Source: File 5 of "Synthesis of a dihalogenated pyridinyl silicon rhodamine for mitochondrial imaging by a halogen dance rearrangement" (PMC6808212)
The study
The authors make a near-infrared fluorescent dye (dye 15) intended for imaging mitochondria, and test its optical properties, where it goes in living human cells, and whether it is toxic.

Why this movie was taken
It is one of four time-lapse movies for the toxicity test, two of untreated U2OS cells (human bone osteosarcoma) and two of U2OS cells given 1 µM dye 15 for 1 h, then washed. The journal caption lists this file as an untreated control, but the supplement numbers the movies differently (its Movie S5 is dye-treated), so the condition is not certain. Filmed with a HoloMonitor M4 holographic microscope, without fluorescence. It is shown as one tilted 3D view in which colour gives height: green 0 µm, black to grey low, white about 7 µm, red 12 µm. Scale at top: 0 to 300 µm. 30 frames, 30 min apart, about 14.5 h.

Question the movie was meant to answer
How do the cells behave over this period, and how often and for how long do they divide?

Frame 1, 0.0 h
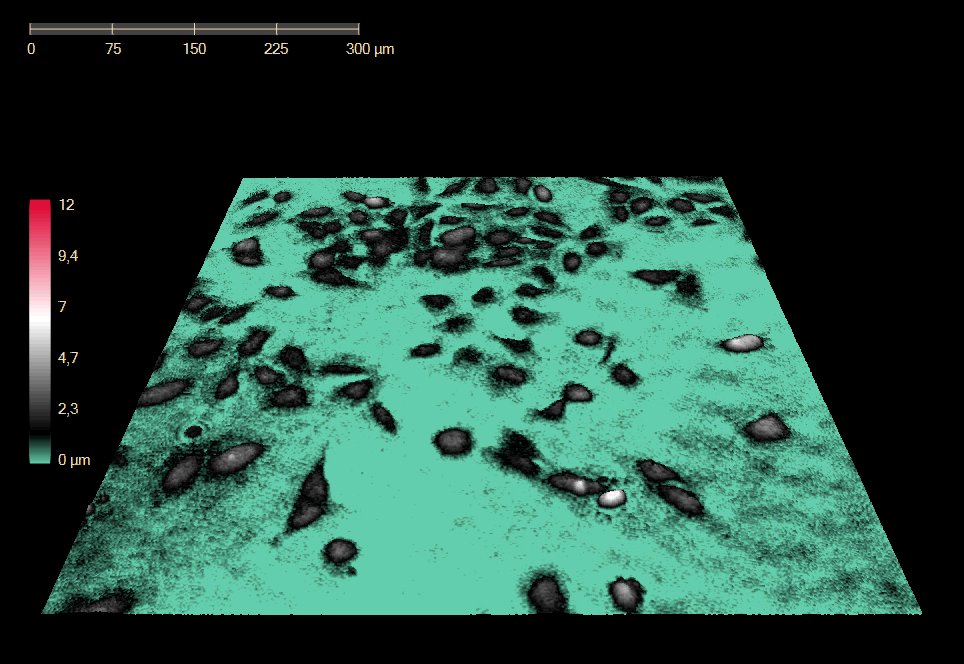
These are U2OS osteosarcoma cells, a p53-competent human line that crawls and divides on a flat surface. The holographic microscope measures how much each cell delays light and converts this to height, so thickness reports cell shape together with how densely the contents are packed. In interphase, integrin adhesions and actin hold the cell spread, with the nucleus and surrounding cytoplasm forming a low mound. On entering mitosis, a cell normally loosens most adhesions, tightens its actomyosin cortex and raises its internal pressure, becoming a tall ball before splitting and respreading. In cultured human cells this usually takes about an hour, so 30 min sampling should catch it in only a few frames. A cationic dye that damaged mitochondria could deplete ATP or generate oxidants, slowing division or killing cells; whether these cells received it is uncertain.

At the start most cells are in interphase: they are low, about 2–4 µm, and oval, spindle-shaped or triangular, with thin margins. They crowd into a cluster at the far side and are sparser nearby, leaving open substrate for migration. A few compact cells reach about 7 µm, including an isolated one and one beside a flatter neighbour. They may be mitotic, but poorly attached or dying cells also round up, so only their next steps can decide.

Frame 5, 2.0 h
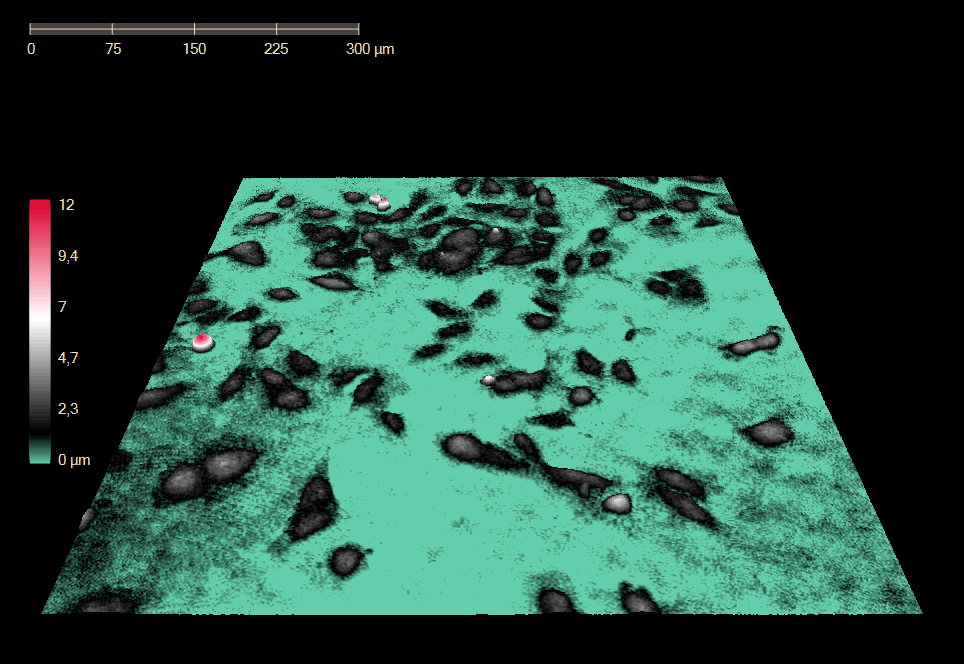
At least one U2OS cell is completing division, so the mitotic machinery works here. At the far edge, a cell still low at 1.0 h is a ball above 9 µm at 1.5 h and two touching tall bodies at 2.0 h. Anaphase and furrow ingression therefore fit within about 30 min, probably through spindle elongation and an actomyosin ring pinching the cortex. Near the left margin, a low oval cell becomes compact and then by 2.0 h stands about 12 µm tall, probably mitotic but not yet split.

The compact cells of about 7 µm I flagged earlier look less like mitosis: the one beside its flatter neighbour stays rounded for 2 h without splitting, so it is perhaps weakly attached or delayed. The isolated one slowly flattens into a two-lobed rod, which could be respreading or a low, slow division. Elsewhere, interphase cells crawl short distances and reshape, several lining up end to end, so adhesion turnover continues.

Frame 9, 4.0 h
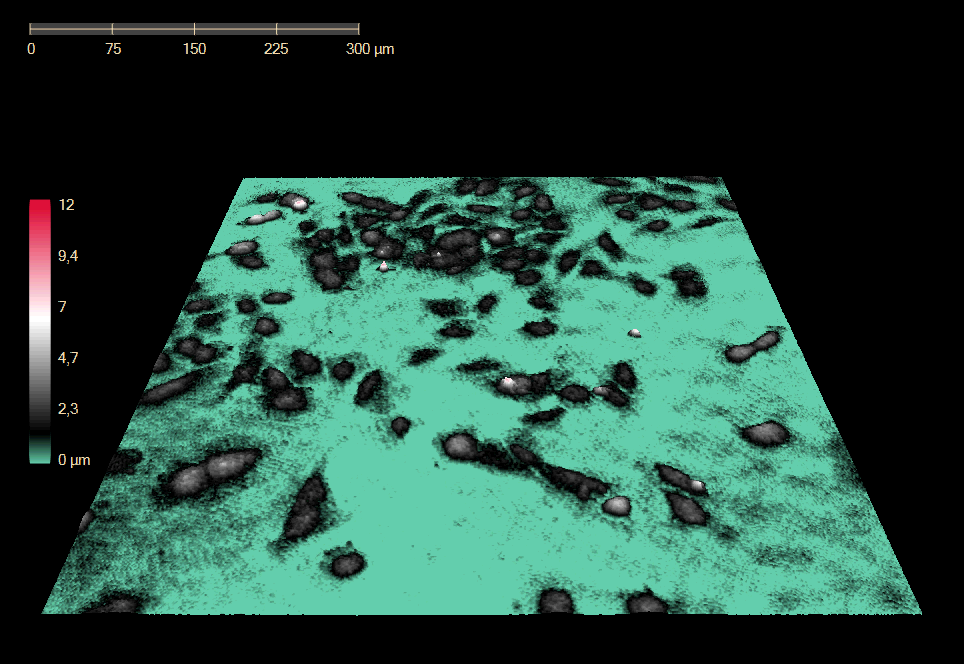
The U2OS cells now divide repeatedly, so spindles, cytokinesis and respreading all work. The 12 µm ball near the left margin proves mitotic: it elongates into a lower two-lobed body by 2.5 h, then flattens to about 4 µm, with two daughters distinguishable by 4.0 h. A spindle-shaped cell bordering the cluster is still low at 2.0 h yet is a tall pair at 2.5 h, so rounding and splitting fit between samples. At the far left, one ball at 3.0 h is paired at 3.5 h, and a neighbour round at 3.5 h is low and two-lobed at 4.0 h. This collapse probably reflects cortical relaxation and renewed integrin adhesion after mitosis.

Small, tall bodies behave differently. One in open substrate shrinks from a thin, ragged form and stays compact without splitting; another appears beside the cluster, and others sit against low cells in the middle of the field and the right foreground. They are much smaller than a mitotic ball, so they are perhaps dying cells or detached fragments. The compact foreground cell beside its flatter neighbour still has not divided, further weakening mitosis, while the two-lobed rod stays joined.

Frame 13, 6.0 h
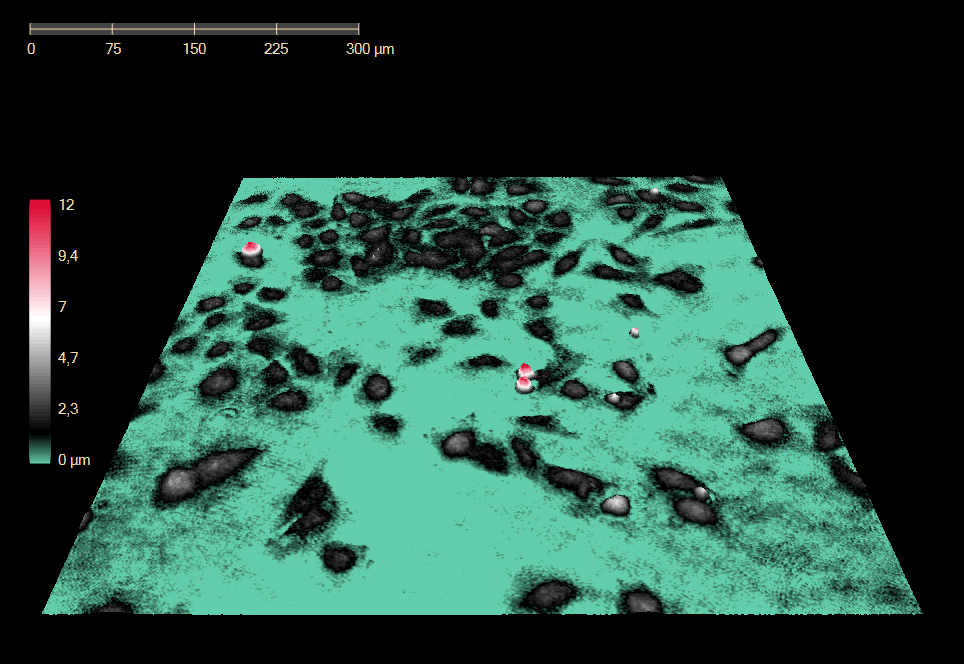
Mitosis continues, but individual cells progress at different speeds. Inside the cluster, a cell only slightly raised at 4.0 h is a ball near 10 µm at 4.5 h and a low, elongated body by 5.0 h, so it probably divided quickly. At the far left, a low cell beside a flatter neighbour rounds up by 4.5 h, reaches 10–12 µm and remains unsplit at 6.0 h. Its spindle checkpoint may still be waiting for chromosomes to attach, though height cannot show this.

The low mid-field cell that carries one of the small tall bodies also enters mitosis: it thickens and rounds by 5.0 h, rises above 9 µm at 5.5 h with the small body still beside it, and becomes two similar-sized, touching bodies at 6.0 h, best read as late division. Carrying such a body therefore does not stop a cell from dividing.

The earlier far-left daughters have flattened to about 2–4 µm, consistent with renewed adhesion. The small body in open substrate and the compact foreground cell still do not divide, while the two-lobed rod remains joined.

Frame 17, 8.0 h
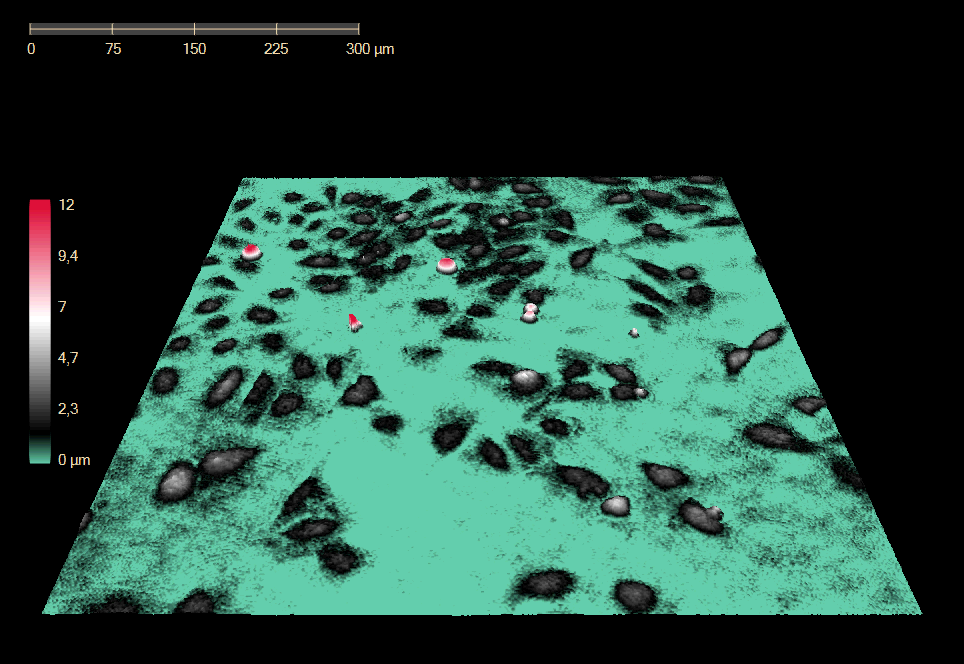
Several U2OS cells pass through mitosis at a normal pace, while two others do not. A low cell left of the open middle ground is a ball near 10 µm at 7.0 h, a two-lobed pair at 7.5 h and flattened by 8.0 h. A tailed cell below the cluster, still low at 7.0 h, is compact at 7.5 h and split at 8.0 h, so it must withdraw its process, round up and furrow within an hour. A far-edge cell, and then another at the cluster border, also round; the first is already a low pair by 7.0 h.

The far-left ball has now stayed tall and unsplit for about 3.5 h, suggesting mitotic arrest or failing attachment. My "late division" mid-field also needs revision: its two bodies become one broad mound by 6.5 h and stay so. The furrow may have regressed, leaving a binucleate cell, though overlapping daughters would look similar.

The two-lobed rod narrows to a thin neck as its halves pull apart. A furrow normally closes within an hour from a tall ball, whereas these halves have stayed low for hours and cover about 900 µm², more than the roughly 650 µm² of the fresh left-margin daughters at 3.0 h. They are more likely two interphase cells still linked by a bridge, perhaps sisters from an earlier division. A narrow, ragged body that shifts position is probably a dying cell or fragment.

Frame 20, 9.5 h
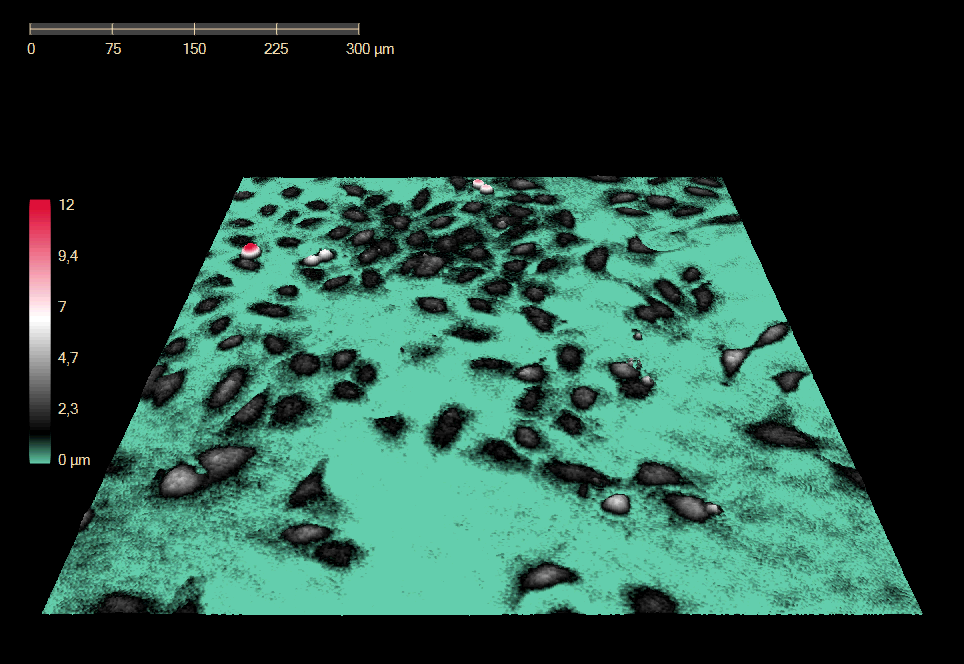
Division keeps pace in most U2OS cells, with rounding, furrowing and flattening following each other within about 1–1.5 h. The cluster-border ball is a tall pair at 8.5 h and a low mound by 9.0 h, probably as cortical tension falls and integrin adhesions re-form. Another tall cell left of the cluster at 9.0 h, and one at the far edge, are both paired by 9.5 h. In the left foreground, a flat cell becomes a ball above 9 µm at 8.5 h, is two-lobed at 9.0 h and low again at 9.5 h; it probably divided, though two separate daughters are not clear.

The far-left ball remains unsplit after about 5 h, strengthening prolonged mitotic arrest over ordinary delay. The mid-field mound lowers and resolves into two adjacent bodies, so overlapping daughters now seem likelier than the furrow regression I suggested.

The ragged body travels tens of micrometres per sample in one direction while shrinking, which suggests passively drifting debris. The rod's two halves remain tethered by a thin bridge while each crawls and reshapes as a low, separate cell would.

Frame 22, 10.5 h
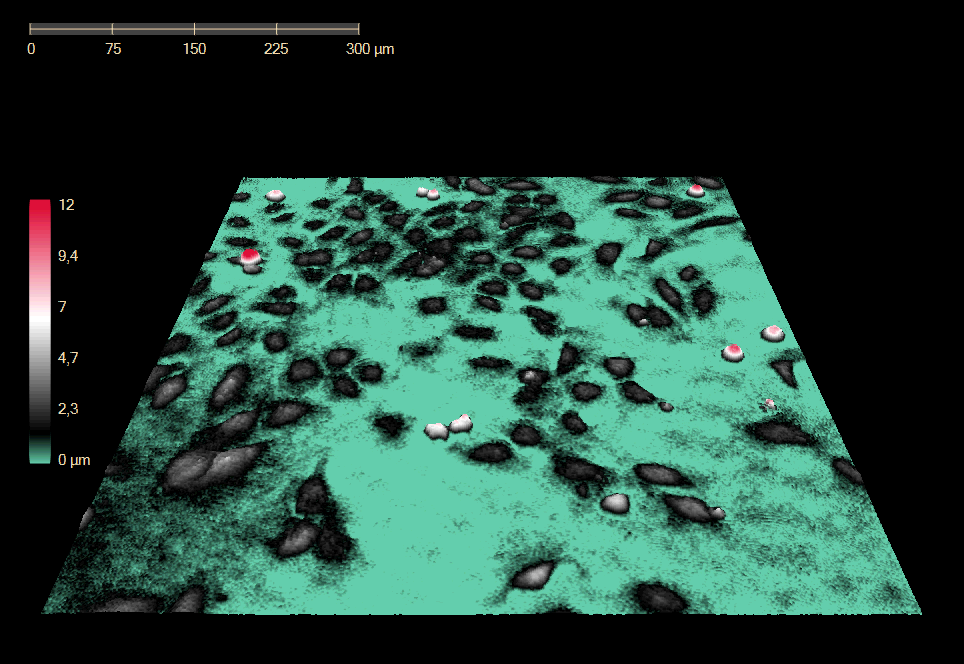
Several U2OS cells enter mitosis within this hour. A flat oval cell in the middle ground becomes a ball of about 8–9 µm at 10.0 h and two touching bodies at 10.5 h, while a far-edge ball also pairs. The pairs seen at 9.5 h are already low by 10.0 h, consistent with rapid cortical relaxation and re-adhesion.

The two tethered halves near the right margin lose their bridge and round up one after the other, to roughly 8–11 µm. Newborn human cells could not normally re-enter mitosis so soon, so this fits two cells that were already in interphase, perhaps sisters keeping similar cell-cycle timing; whether they divide will test that.

The far-left ball remains about 12 µm tall after 6 h and has not shrunk. Its flat neighbour rounds beside it to about 8–9 µm at 10.0 h, then lies as two low pieces on either side of the ball at 10.5 h. That neighbour probably divided while the ball did not, although the ball hides part of it, so arrest of the ball remains likely but unproven. The compact foreground cell still does not divide.

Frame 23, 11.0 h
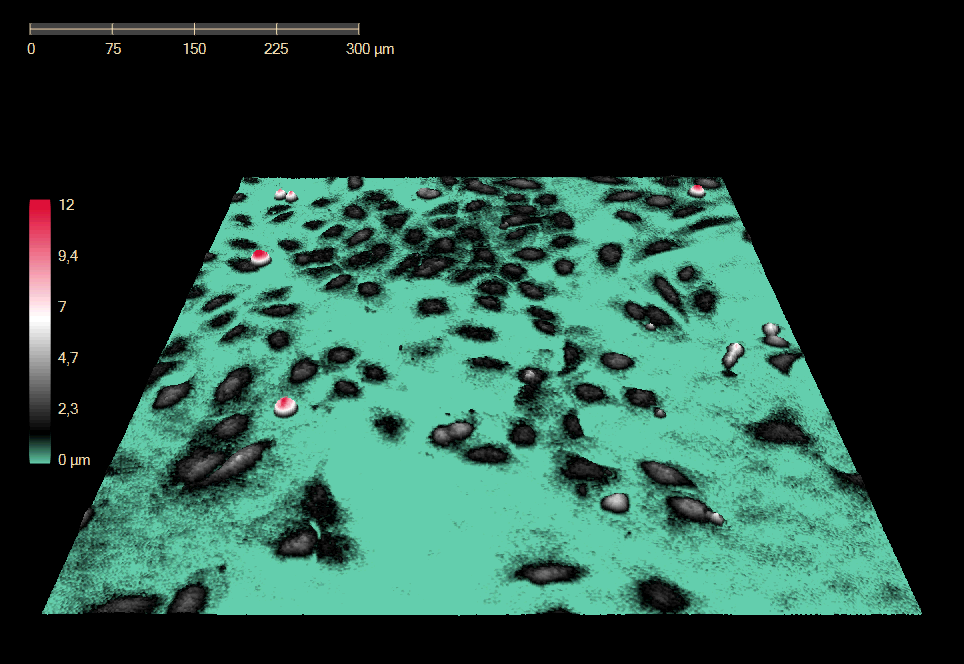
Four mitotic cells move forward together, and the test I set is largely met. The two once-tethered halves near the right margin, balls at 10.5 h, both appear to divide: one is now a two-lobed body, the other a rounded body touching a lower one, probably daughters respreading unevenly. Near-synchronous division fits sister cells sharing inherited cell-cycle timing, and supports reading them as two interphase cells earlier. A ball at the far left corner also pairs.

The middle-ground pair drops from about 7 µm to roughly 4–5 µm and the far-edge pair is low too, so cortical relaxation and re-adhesion again take about 30 min. At left, a spread oval cell becomes a ball of about 10–12 µm within one sample, probably by shedding adhesions and tightening its actomyosin cortex on mitotic entry.

The far-left ball stays near 12 µm after about 6.5 h while shifting past its low neighbour, so it is probably weakly anchored and perhaps still arrested. The compact foreground cell is unchanged.

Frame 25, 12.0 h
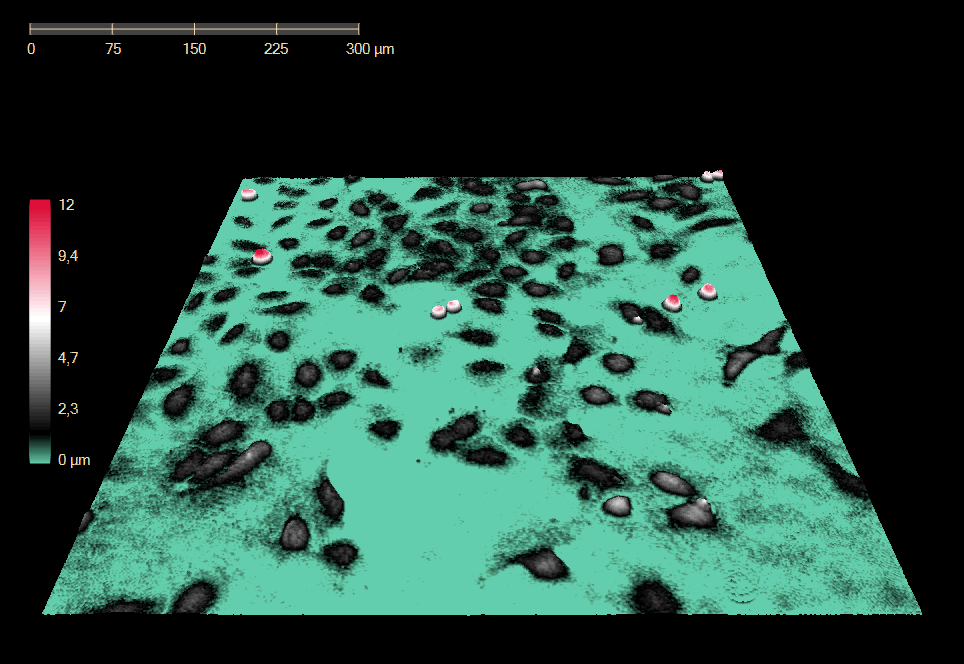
Mitosis stays brisk: the left-hand cell that had just rounded at 11.0 h completes the sequence in an hour, becoming two low lobes joined by a narrow neck at 11.5 h and two flat neighbours by 12.0 h. Its furrow therefore closes in about 30 min, and falling cortical tension with renewed adhesion probably flattens the daughters. A low cell just below the cluster is a ball at 11.5 h and two balls of roughly 7–9 µm at 12.0 h. Two neighbours right of centre, both low at 11.5 h, round up together, perhaps as sisters sharing cell-cycle timing. A pair at the far right corner and a ball at the far left are also new. The left-foreground cell that rounded at 8.5 h now lies as two low bodies beside its spindle-shaped neighbour, so it did divide.

The once-tethered cells near the right margin spread into a joined low shape. I cannot count four daughters, so my claim that both divided remains unproven.

The far-left ball, near 12 µm for about 7.5 h, and the compact foreground cell remain unsplit. Interphase cells in the foreground separate or extend thin sheets and tails, consistent with migration.

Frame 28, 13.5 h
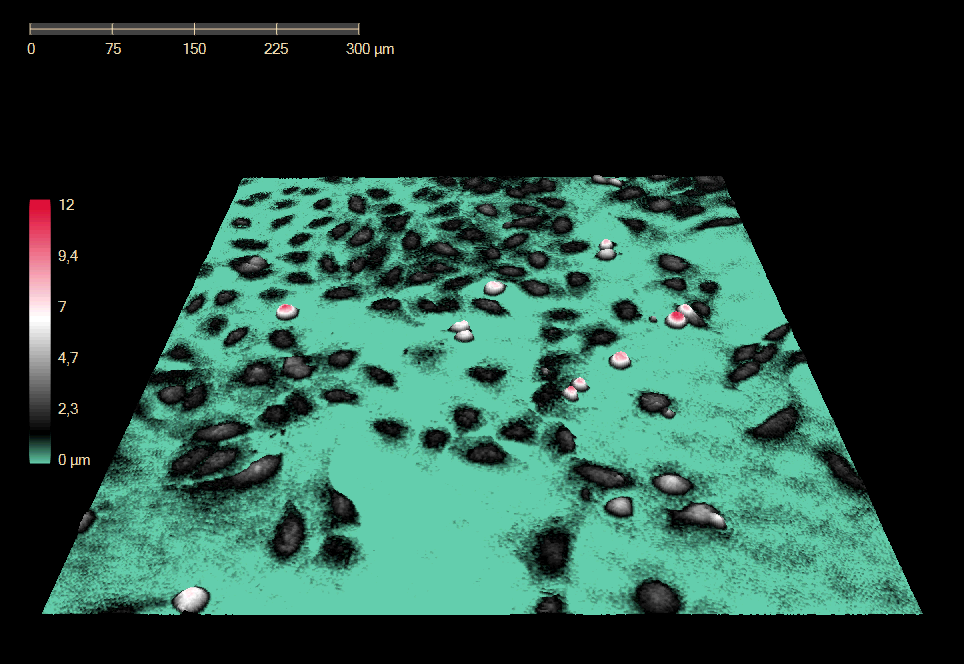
Delayed and prompt mitoses finish side by side. The far-left ball, tall for about 8 h, becomes two touching bodies at 13.0 h and a low, lobed mound at 13.5 h. The two bodies together are about the size of the ball, so it is the ball that splits and not a neighbour rounding beside it. My suspected arrest was therefore a long delay. Perhaps its chromosomes finally satisfied the spindle checkpoint, although slippage with a failed furrow remains possible because the daughters are not clearly separate.

By contrast, two flat left-hand cells are balls of about 10–12 µm at 12.5 h, paired at 13.0 h and low by 13.5 h, showing the usual rapid furrowing and respreading. Several other cells, at the far side, below the cluster and right of centre, pair by 13.5 h. One of the two synchronous neighbours right of centre splits by 12.5 h while the other still has a tall body, weakening my sister-timing suggestion there; a third, low cell beside it rounds up at 13.5 h.

The once-tethered cells now resolve into four low bodies, so both probably divided, which strengthens shared timing for that pair. The compact foreground cell still does not divide.

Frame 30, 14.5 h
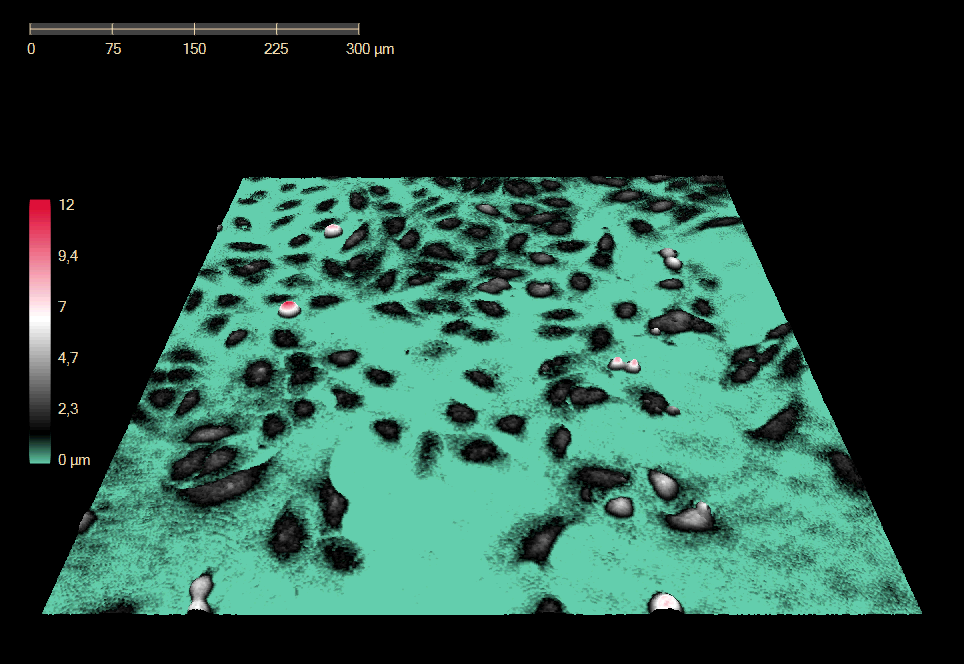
Mitosis continues at the same pace to the end of the movie, so proliferation shows no sign of slowing. A cell right of the cluster goes from low at 13.5 h to a 10–12 µm ball at 14.0 h and a pair at 14.5 h, meaning rounding, anaphase and furrowing fit within an hour. The pair below the cluster drops to one elongated low body, then resolves into two flat cells, probably as cortical tension falls, adhesions re-form and the daughters crawl apart.

Other cells take longer: the ball right of centre and one at the near-left edge split only after staying tall at 14.0 h, and one at left remains near 10–12 µm, unsplit for at least 1 h. The tall right-of-centre neighbour and the cell that rounded beside it merge into one broad mound without clear daughters, so their divisions are unproven. The delayed far-left cell stays low but likewise unresolved.

Most mitoses I could follow took about 1–1.5 h, without widespread death. The compact foreground cell never divided. Because treatment is uncertain, this alone cannot establish dye safety.

